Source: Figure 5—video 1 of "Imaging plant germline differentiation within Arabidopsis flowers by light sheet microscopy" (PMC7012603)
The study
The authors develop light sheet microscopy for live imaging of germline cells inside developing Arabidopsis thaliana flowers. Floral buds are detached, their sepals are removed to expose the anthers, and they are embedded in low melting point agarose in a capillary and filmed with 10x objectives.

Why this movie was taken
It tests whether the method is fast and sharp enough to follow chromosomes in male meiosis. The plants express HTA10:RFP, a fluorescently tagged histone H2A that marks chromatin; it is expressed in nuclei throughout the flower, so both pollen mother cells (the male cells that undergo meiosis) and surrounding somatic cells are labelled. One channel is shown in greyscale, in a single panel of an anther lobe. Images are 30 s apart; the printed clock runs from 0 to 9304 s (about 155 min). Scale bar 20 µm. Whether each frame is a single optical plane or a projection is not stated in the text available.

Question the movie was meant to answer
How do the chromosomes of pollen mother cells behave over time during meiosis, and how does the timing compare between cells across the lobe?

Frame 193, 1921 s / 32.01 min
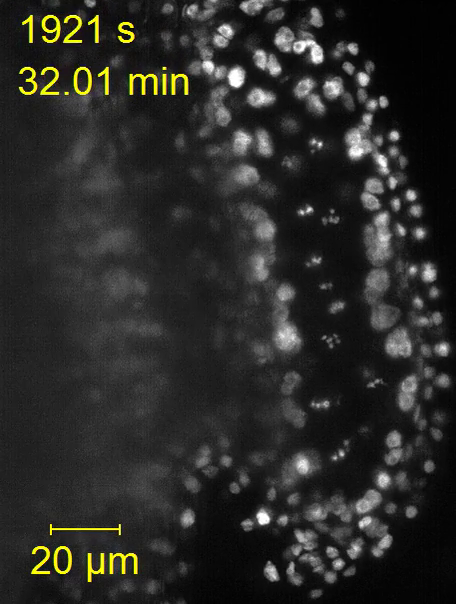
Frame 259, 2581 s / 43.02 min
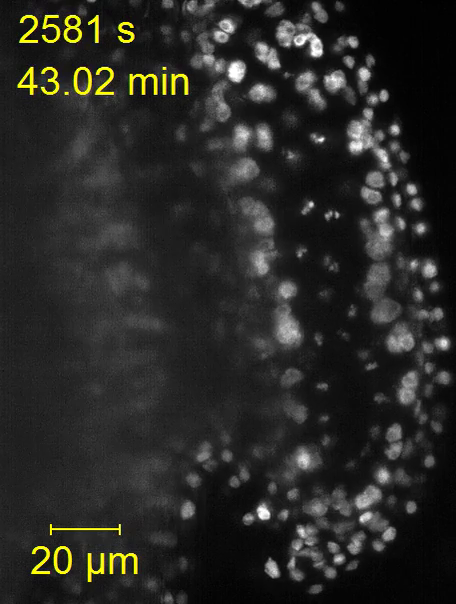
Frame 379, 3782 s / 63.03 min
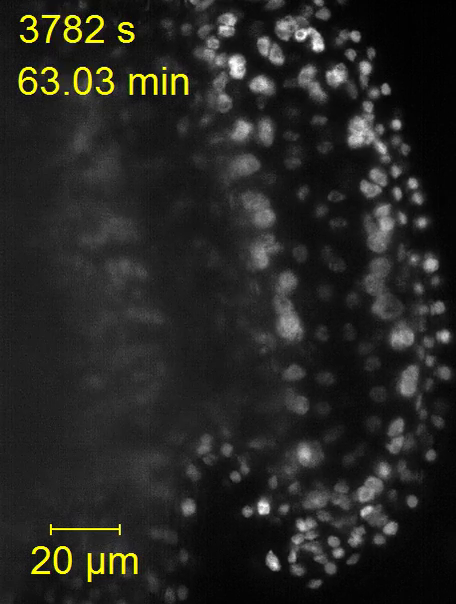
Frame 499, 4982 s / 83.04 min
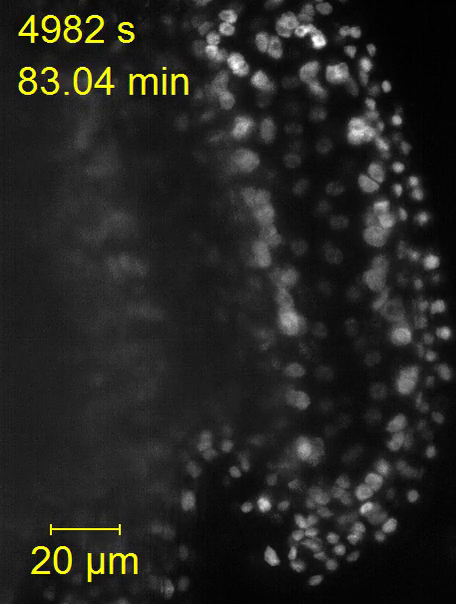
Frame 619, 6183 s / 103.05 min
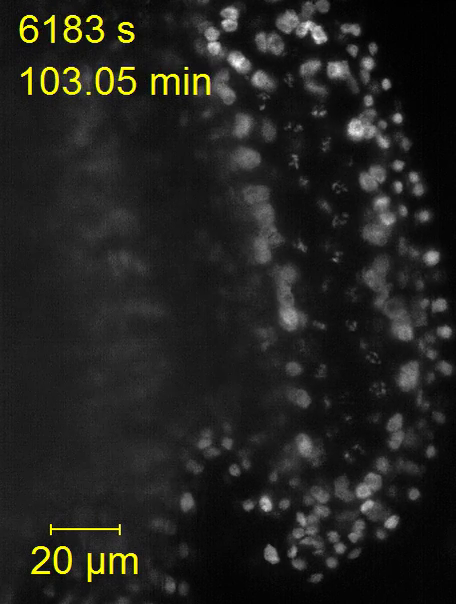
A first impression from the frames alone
The lobe divides as two cohorts with a recurring sharp timing break, not as a smooth wave. Seen: the events cluster into two bouts separated by an empty interval of roughly 5 min. Anaphase I runs at about 36.5–40 min in lower and middle cells, then 45–47.5 min in upper cells. Recondensation is at about 85–87.5 then 92–95 min, and anaphase II at about 108.5–111 then 115.5–118.5 min. At 88.5 and 93 min the middle cell is already broken into bright bodies, while the next cell up, only about 10 µm away, keeps mostly smooth nuclei. A smooth gradient or steadily spreading signal should fill the gap. Inference: the meiocytes may form two cytoplasmic domains, each internally coupled, with weak or closed channels between them, or two lineage or age groups. The notes describe a graded lag and do not draw out the step.

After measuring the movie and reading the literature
Pollen mother cells divide in two timed blocks
In one filmed Arabidopsis anther lobe, the 11 pollen mother cells that could be timed at the first division fell into two neighbouring groups, four tip-side cells about seven minutes behind seven base-side cells, and the same break, about 10 micrometres wide, was still there at the second division.

The first reader saw the pollen mother cells of one anther lobe divide in two bouts rather than as a smooth wave. In this one locule the pixels bear that out; in the only other locule that could be tested, they do not.

After removing drift and duplicate frames, I timed 11 cells at anaphase I. Seven base-side cells separated at 36.2–39.7 min, four tip-side cells at 44.3–46.2 min, and none between. Nineteen curated nuclei recondensed at 85.0–88.0 or 93.0–95.3 min. Seventeen nuclei entered anaphase II at 108.0–108.8 or 115.7–117.8 min. The break lies at the same place each time, between nuclei about 10 µm apart. A step beats a straight line clearly at the last two transitions but weakly at anaphase I, where the largest-gap test is not significant (p=0.098). One fitted nucleus falls inside the empty recondensation interval and was dropped without a separate test.

The step may not be there at entry. One pair of cells across the break resolved bivalents 1.5 min apart, yet separated homologues 6.5 min apart. Only one of four tip cells could be timed at entry, and cells D and K, with lower limits of 33.7 and 32.3 min from entry to anaphase I, leave room for overlap. Afterwards the lag persists: 6.7 and 7.2 min in that pair. In the other border cell it rose from 6.0 to 9.1 min, so it is not constant. The later steps mostly echo one delay. The base group tightened from 3.5 to 0.8 min; the tip group did not.

What separates the groups is untested. Reviews credit cytoplasmic channels with synchrony while noting they cannot be the sole cause, and tobacco meiocytes have about 140 channels each. Nothing here marks channels or callose. A local delay of metaphase I, lineage groups, or a second locule outside the slab remain possible, and the movie is a projection of only some layers.

In the wild-type Figure 7—video 1, 17 kept nuclei recondense over 4.6 min with no gap above 0.8 min. The mutant movies are too coarse.

The authors report a gradient in this movie, tip cells about 4 min late, and Figure 5A shows a few out-of-step neighbours. The passages read describe neither a step nor its persistence, and title and abstract searches found no such report. It is a sharp pattern in one locule that needs a 3D check on more lobes before any mechanism is argued.

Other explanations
1. Smooth gradient with missing cells. The base-side anaphase I slope (0.07 min/µm) predicts about 0.8 min across 12 µm; 6–6.5 min is seen. At the later transitions the groups have almost no slope. The weak anaphase I statistics keep it alive for that transition alone. About 10%.
2. Out-of-plane cells fill the interval. The movie is a projection of some layers only. No blurred nucleus in the slab was seen to divide in the empty anaphase I interval, but cells at other depths are unseen. About 10%.
3. Two locules in one slab. No row of tapetal or septum nuclei crosses the cavity at the break; a septum above or below the slab is not excluded. About 10%.
4. Lineage or age groups. Predicts the full lag at entry; the one pair timed was only 1.5 min apart. Not excluded, as 3 of 4 tip cells were not timed. About 20%.
5. Local delay of metaphase I in the tip group (checkpoint, temperature, light, oxygen or handling). Fits a lag that appears after entry; the sample moved a lot early on. About 25%.
6. Display, clock or splice artefact. Both groups are read in the same frames. Under 2%.

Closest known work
Nearest, opened: PMC7012603 (the source). Same movie, same direction, a ~4 min base-to-tip gradient. Left as new: in this one locule the lag is a sharp step between two groups that lasts to anaphase II.
PMC6559805 (passages opened): live Arabidopsis male meiosis; mentions asynchrony in late meiosis, 3–15 min sampling; no spatial groups in the passages read.
PMC10223186 (passages opened): channels between pollen mother cells are thought to set synchrony, but cannot be the sole cause; no step inside a locule in the passages read.
PMC8138938 (passages opened): tobacco meiocytes have about 140 channels at leptotene, clustered in the wall, with a suggested role in synchrony; static, other species.
PMC4203904, PMC4234643, PMC9467646: titles/abstracts only.

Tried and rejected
The kymograph shows the step but mixes in tapetum and early drift; overview only. The recondensation detector gave spurious times on wall and dim nuclei, dropped by location and fit after viewing (15 of 34), which is a curated selection; one of them (no. 31) falls in the empty interval. The same detector gave four false early times on Figure 7—video 1. Entry could not be timed across the locule because of drift and blur. smg7-1 movies too coarse. I first wrote that the lag is passed on nearly unchanged; cell I (6.0, 6.2, 9.1 min) contradicts that, so it was narrowed to 'persists'. Tightening was seen in the base group only. The searches cover titles and abstracts of open papers; older work on channels was not read directly.

